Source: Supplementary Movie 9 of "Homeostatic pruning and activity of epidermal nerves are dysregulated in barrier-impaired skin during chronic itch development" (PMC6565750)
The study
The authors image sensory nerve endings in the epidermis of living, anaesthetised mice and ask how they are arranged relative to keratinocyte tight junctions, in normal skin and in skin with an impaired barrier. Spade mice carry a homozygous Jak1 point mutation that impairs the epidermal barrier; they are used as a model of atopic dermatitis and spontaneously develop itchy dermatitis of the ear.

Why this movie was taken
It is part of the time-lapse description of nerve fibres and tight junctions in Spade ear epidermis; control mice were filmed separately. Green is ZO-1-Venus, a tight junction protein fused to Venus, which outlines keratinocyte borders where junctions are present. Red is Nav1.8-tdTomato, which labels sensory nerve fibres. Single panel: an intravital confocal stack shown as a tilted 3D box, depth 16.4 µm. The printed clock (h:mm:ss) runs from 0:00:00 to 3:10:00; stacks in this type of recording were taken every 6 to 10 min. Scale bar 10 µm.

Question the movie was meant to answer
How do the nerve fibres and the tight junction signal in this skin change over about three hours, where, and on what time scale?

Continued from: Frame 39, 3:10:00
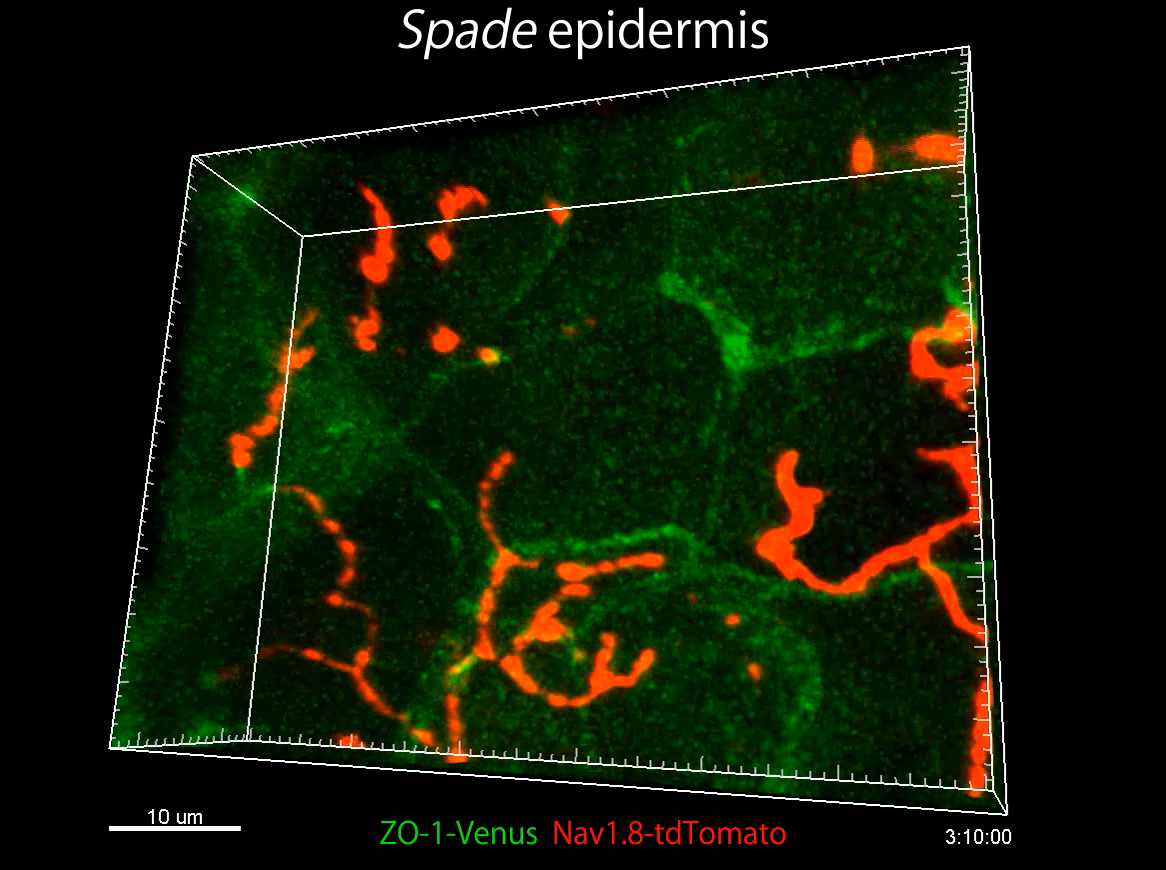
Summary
Sensory endings share the outer epidermis with keratinocytes sealed by ZO-1-containing tight junctions, a barrier that must persist while cells and nerve branches turn over. In this Jak1-mutant ear, a central keratinocyte began with two nested ZO-1 outlines, the sign of a junction polygon being replaced. A long Nav1.8-tdTomato fibre with no visible trunk connection ran inside the outer outline. It was continuous until 0:20:00, then a chain of beads by 0:30:00, as the outer outline lost half its contrast or more; by 1:00:00 a single inner outline remained. Near-simultaneous failure of about 45 µm suggests degeneration of a severed piece rather than tip withdrawal. The beads did not rejoin. Those beside the adjacent ending vanished between 1:20:00 and 1:50:00, while others dwindled and the largest bulb remained at 3:10:00. In the neighbouring tangle, an arm shortened by about 3 µm and an inner strand was lost, but most apparent gaps were transient or absent from a deeper view. The thick adjacent ending survived, extending and withdrawing its tip by a few micrometres over 10 to 30 minutes. At the far left, a second nested ZO-1 outline faded between 2:10:00 and 2:40:00.

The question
The movie answers this partly. The nerve changes are clearest: collapse within about ten minutes (0:20:00 to 0:30:00), clearance over one to nearly three hours (1:00:00, 1:50:00, 3:10:00) and tip movement over tens of minutes (1:30:00, 2:20:00, 3:00:00). Tangle loss is limited (2:50:00, 3:10:00), because branches leave the imaged slab. The main ZO-1 change is loss of outer polygons over about 20 to 40 minutes, around the central cell from 0:20:00 and at the far left from 2:10:00, while inner or neighbouring borders persist. The border vacated by the fibre was present throughout, strongest before 0:20:00 and faintest at 1:50:00. The first ZO-1 loss coincides with fibre collapse, but ten-minute sampling and the tilted projection cannot order or link them, and ZO-1 does not measure barrier leakage. In control skin from the same study, fibres also fragment beside a strengthening ZO-1 band, so fragmentation itself is not specific to the mutant.

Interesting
1. Fibres a few micrometres apart met opposite fates: one collapsed while the thick adjacent ending kept moving. The simplest explanation is that only the first had lost its trunk, though calibre or calcium load could contribute. I am confident of the difference, moderately of the cause. Deeper stacks tracing each fibre to its trunk, calcium imaging and Sarm1 deletion in sensory neurons would test it.

2. Debris cleared unevenly, with beads of the same fibre vanishing up to hours apart. Local keratinocytes or Langerhans cells may differ in uptake, or larger pieces may take longer. I am moderately confident of uneven clearance. Membrane and lysosome reporters in each cell type, with deeper stacks, would reveal who engulfs what.

3. The fibre collapsed as the outer junction polygon disappeared, and its beads lay along the inner polygon. A newly formed junction might have cut the fibre off earlier, or turnover and degeneration might merely coincide. My confidence in the timing is good, in causation low. Unprojected, faster stacks begun before the double outline forms could order contact, severing and ZO-1 loss, and local junction ablation could test causation.

